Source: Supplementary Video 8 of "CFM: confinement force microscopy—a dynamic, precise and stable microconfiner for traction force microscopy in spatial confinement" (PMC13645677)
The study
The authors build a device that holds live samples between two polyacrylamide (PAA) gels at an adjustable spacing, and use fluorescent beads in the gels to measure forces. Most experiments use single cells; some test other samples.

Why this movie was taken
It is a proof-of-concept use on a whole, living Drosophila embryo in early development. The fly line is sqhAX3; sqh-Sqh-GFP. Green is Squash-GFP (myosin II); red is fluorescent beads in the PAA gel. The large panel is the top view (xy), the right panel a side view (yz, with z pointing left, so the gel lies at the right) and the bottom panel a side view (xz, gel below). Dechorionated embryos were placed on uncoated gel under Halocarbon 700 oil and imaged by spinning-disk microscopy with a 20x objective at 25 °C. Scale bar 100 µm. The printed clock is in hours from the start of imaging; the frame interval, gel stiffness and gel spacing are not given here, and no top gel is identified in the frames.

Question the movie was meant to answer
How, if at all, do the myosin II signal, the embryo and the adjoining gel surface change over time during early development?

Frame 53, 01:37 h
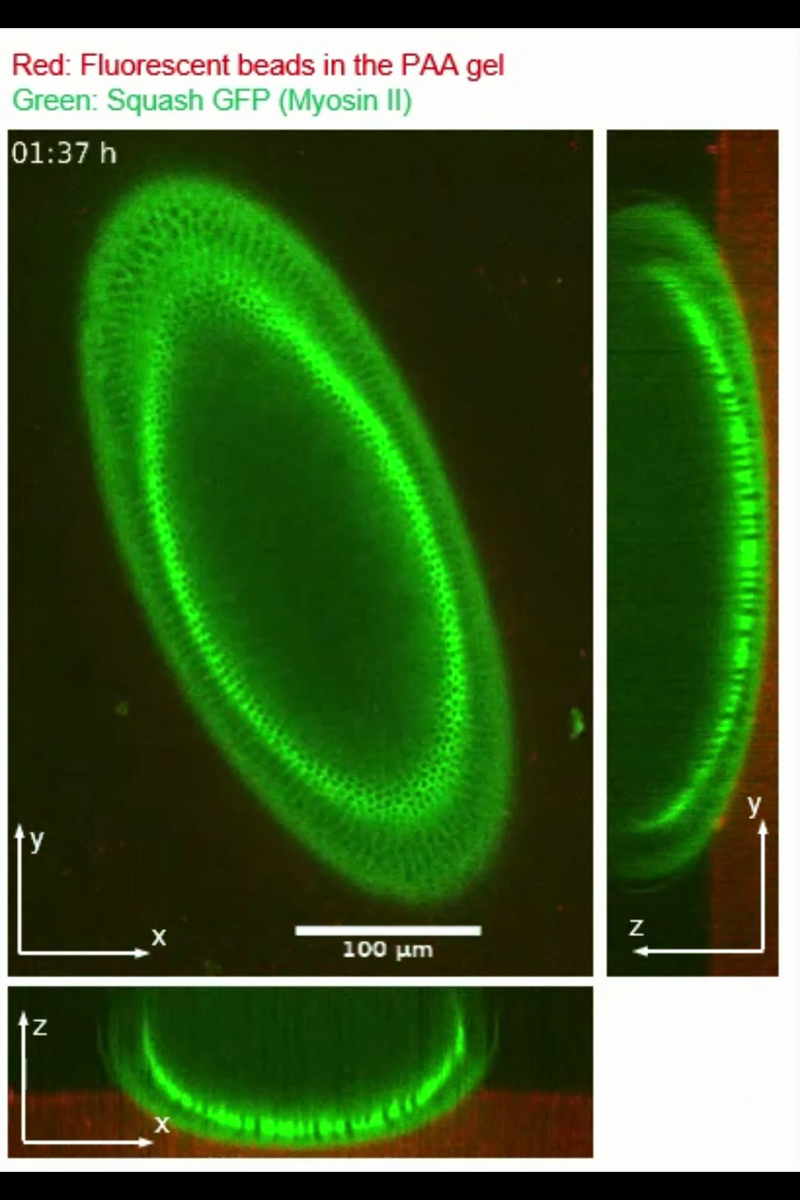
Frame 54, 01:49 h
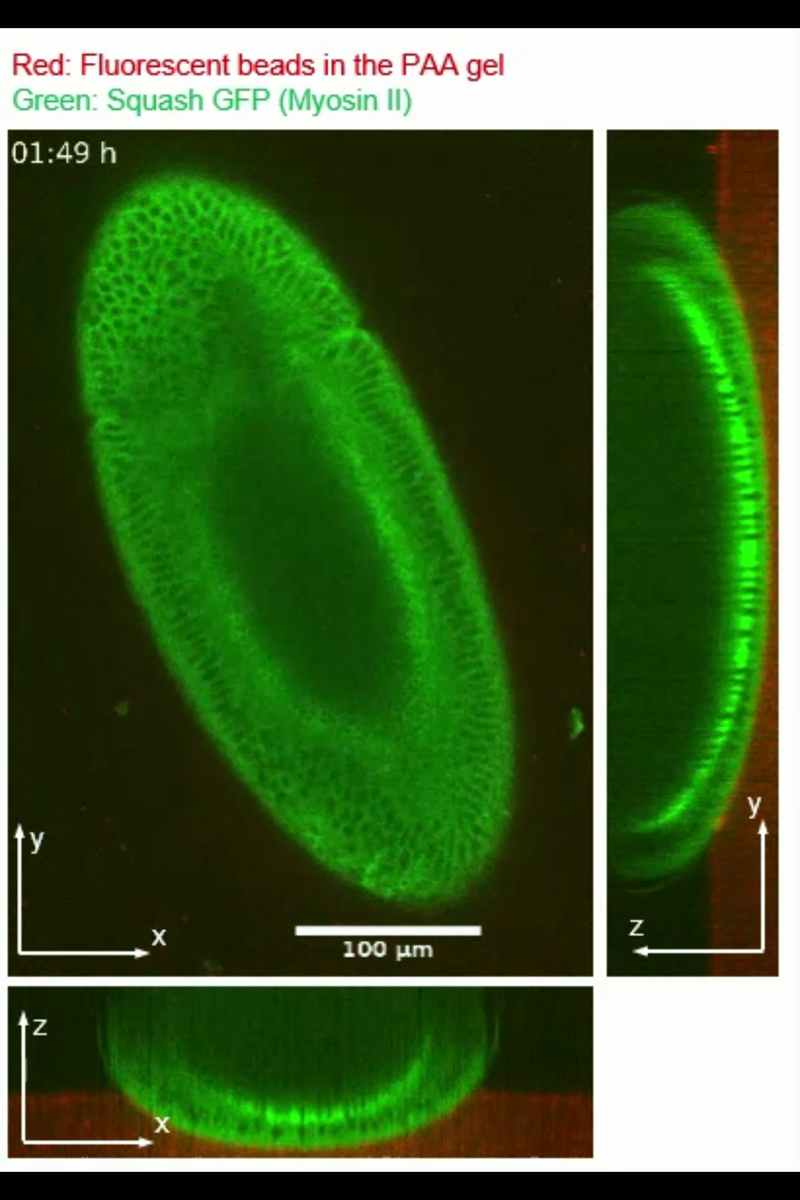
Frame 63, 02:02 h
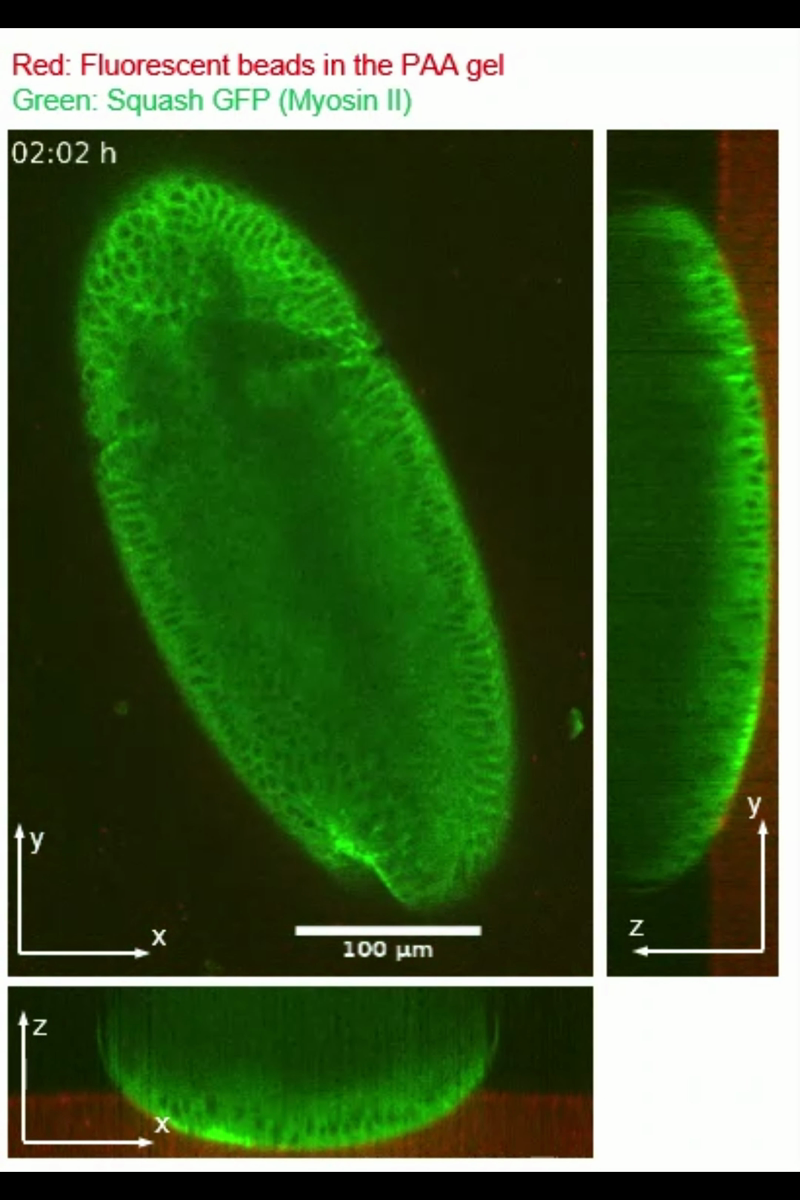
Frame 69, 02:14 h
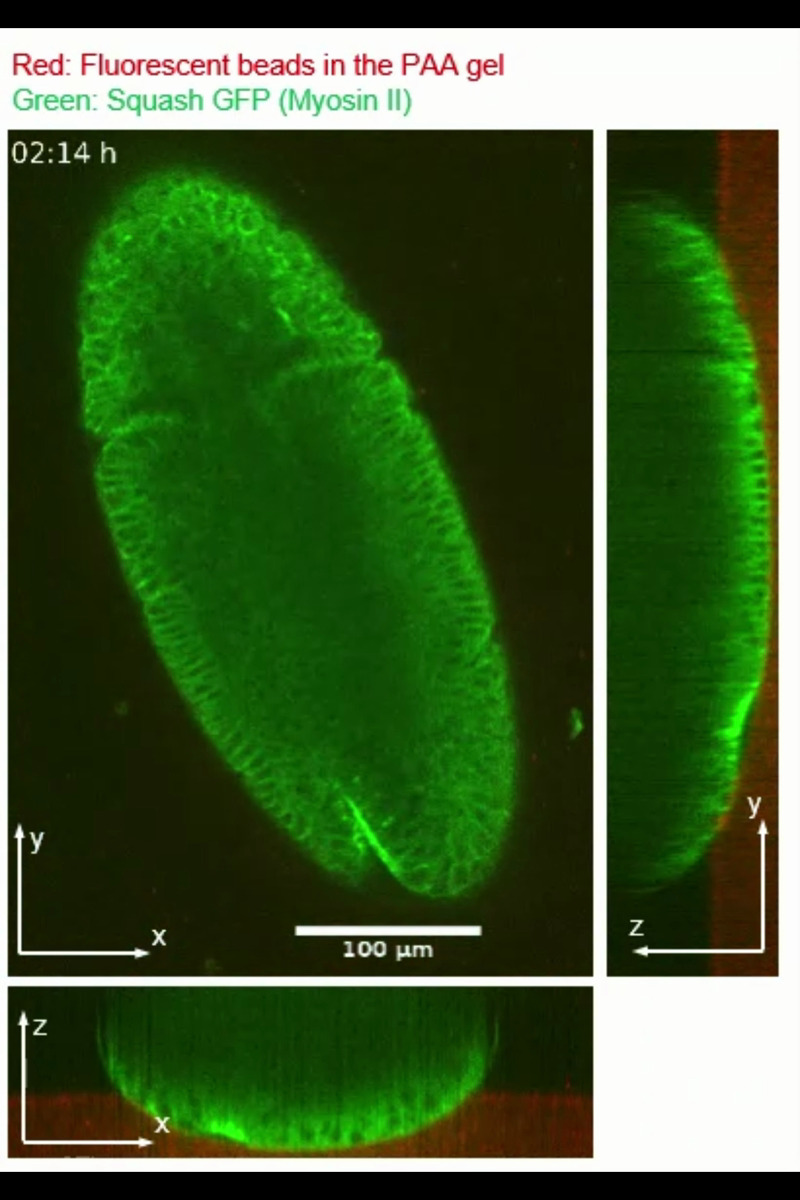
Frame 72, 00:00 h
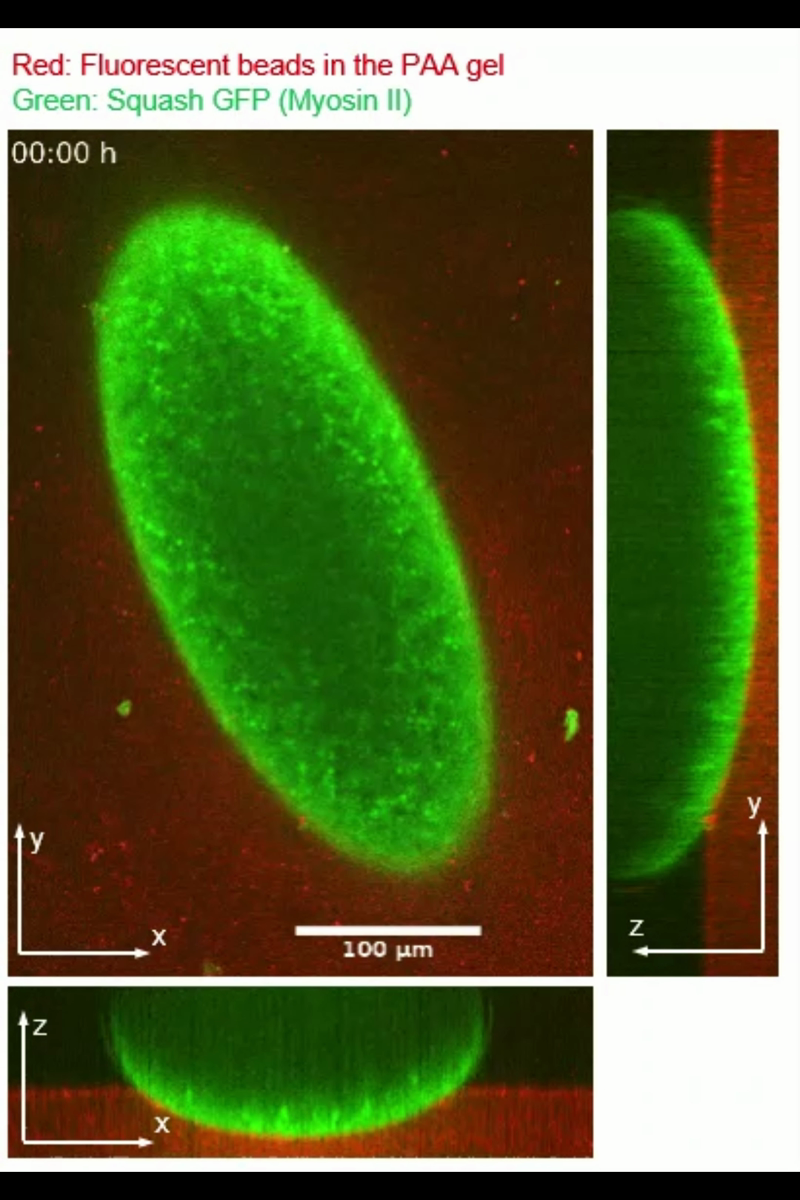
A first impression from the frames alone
The groove may be shallowest where the embryo presses on the gel and deeper near the tail, suggesting local mechanical hindrance of ventral furrowing. Seen: about 25 minutes after the cephalic furrow appears, the gel-facing tissue has drawn back only about 4-7 µm, while near the tail, in the top-view plane further from the deepest contact, the same side forms a sharp, myosin-lined cleft. Established: the ventral furrow and cephalic furrow normally begin at about the same time, and mesoderm invagination is usually far advanced within such an interval. Inference: pressure from the gel, or loss of perivitelline space at the contact, may slow or flatten the fold there. Competing readings are that the tail cleft is the posterior midgut, that the sections miss the furrow centre, that the top-view cleft is a lengthwise slice that looks deep, or that the position along the body axis sets the depth.

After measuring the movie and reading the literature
Fly embryo's belly fold, shallower against gel
In one fly embryo resting on a soft gel, a belly fold appears near the tail before it appears where the body presses on the gel; part of the difference in depth comes from how the top view cuts the fold, and whether the gel causes the rest is untested.

The cause cannot be tested with these files: there is one embryo, no free control, no reslicing and 12 min sampling. What follows is 1 of 1 embryo.

As cellularization ends, myosin gathers in a strip on the gel-facing side, left of the deepest contact, and the strip sinks. The fold the first reader saw is real, but it rests on two time points; the yz panel is stale in frames 66-68.

At 01:49 the cephalic furrow has notched and the tail shows weak myosin patches, while the gel side has little excess apical myosin (154 against 145 at the mirror site). At 02:02 it has (199 against 148), yet its surface is flat; the tail is already notched. At 02:14 the gel side has drawn back 3-7 um in both side views and the tail shows a sharp, myosin-lined cleft 47 um long in the plane.

The three sightings fit one lengthwise groove, most simply the ventral furrow, though this uses section positions inferred from chord widths. The tail line is 9 degrees off the body axis at 02:14 but 22 degrees off at 02:02, so a separate posterior fold is not excluded.

Section geometry inflates the tail cleft. With its mouth held at the surface, an ellipsoid model gives a true depth near 16 um (12-19), not 47 um. That is still about twice the gel-side shift, and the 02:02 notch is 9-13 um against no dip. So slicing explains much of the contrast but, on this model, not all of it. Without the mouth constraint the model settles nothing.

Unconfined furrows form first and deepest in the middle (PMC9187723); here the tail leads. That is the best evidence for hindrance by the gel. Lateness itself is not shown: the gel-side fold is 12-24 min old at 02:14, and normal invagination takes 15-20 min (PMC8896829). Contact and position along the axis are confounded, and a stiff vitelline membrane over fluid could spread the load (inference).

The paper analyses cellularization only, and its figure stops at 01:37, before the furrow. No other movie shows an embryo.

Verdict: an ordinary ventral furrow with an exaggerated tail end and an unexplained tail-first remainder (about 65%); local hindrance by the gel about 20%; different folds at tail and mid-body about 15%.

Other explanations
1. Gel pressure or loss of perivitelline space slows or flattens the fold in the contact zone: about 20%.
For: the gel-side dips lie below the undisturbed gel level, the tail cleft about at it; the gel side was flat with myosin present at 02:02; tail-first order; the residual depth difference after correction.
Against: one embryo, no free control; contact zone and axial position are confounded. Inference: a stiff vitelline membrane over fluid would spread the gel's pressure.

2. Tail cleft is the posterior midgut or another posterior fold, so that tail and mid-body are not the same fold: about 15%; it would remove the contrast.
For: close to the posterior pole, very myosin-rich, 22 degrees off the axis at 02:02.
Against: in line with the gel-side groove, nearly lengthwise at 02:14, no clear advance headward in 12 min.

3. Position along the axis alone: cannot be separated, but the normal gradient is the other way, deepest in the middle.

4. Mid-body furrow already closed and hidden by scatter: under 5%. Against: bright apical myosin is still at a broad open dip.

5. Drift, codec or display error: does not explain the dip, as most of the outline stays put; the codec does make yz stale in frames 66-68.

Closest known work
PMC9187723 (opened by keyword), the nearest: embryos in a soft gel cylinder that preserves shape, light sheet; the furrow forms first and deeper in the mid-region and spreads to the poles although myosin is uniform. Same: a lengthwise furrow compared along the axis. Differs: isotropic data, no one-sided load, and the opposite order. What is left as new: one embryo under a one-sided gel load in which the tail indents first; cause untested.
PMC8896829 (opened): invagination takes 15-20 min, switch near 9 min; no confinement.
PMC4846315 (opened): laser fixation of tissue to the vitelline membrane displaces or impairs invagination; a local block but not an outside gel.
PMC5440693 (opened): embryo shape and constraint orient myosin force; embryos explicitly not compressed.
PMC12527948 (opened): gave no usable cephalic-to-ventral furrow interval in the passages read.
PMC5264015 (listing only): magnetic deformation and invagination; not opened.
Eight searches listed no paper on a one-sided gel load and furrow depth; the search covers open titles and abstracts only.

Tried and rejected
My first reading, that section geometry could account for the whole depth contrast, failed a tighter check: constraining the model at the cleft mouth leaves about 16 um at the tail against 3-9 um on the gel side, so I narrowed it. Direct comparison of the raw 47 um cleft with the dip was also rejected, as the planes cut the groove differently. The myosin-peak measure failed its null at unchanged yz sites and is kept only as support. Fixed-threshold edge tracing was disturbed by printed letters and arrows and replaced by a half-maximum edge. Whether gel or fluid fills the dip was inconclusive in the red channel. The cephalic furrow as a clock was dropped for want of a sourced interval.

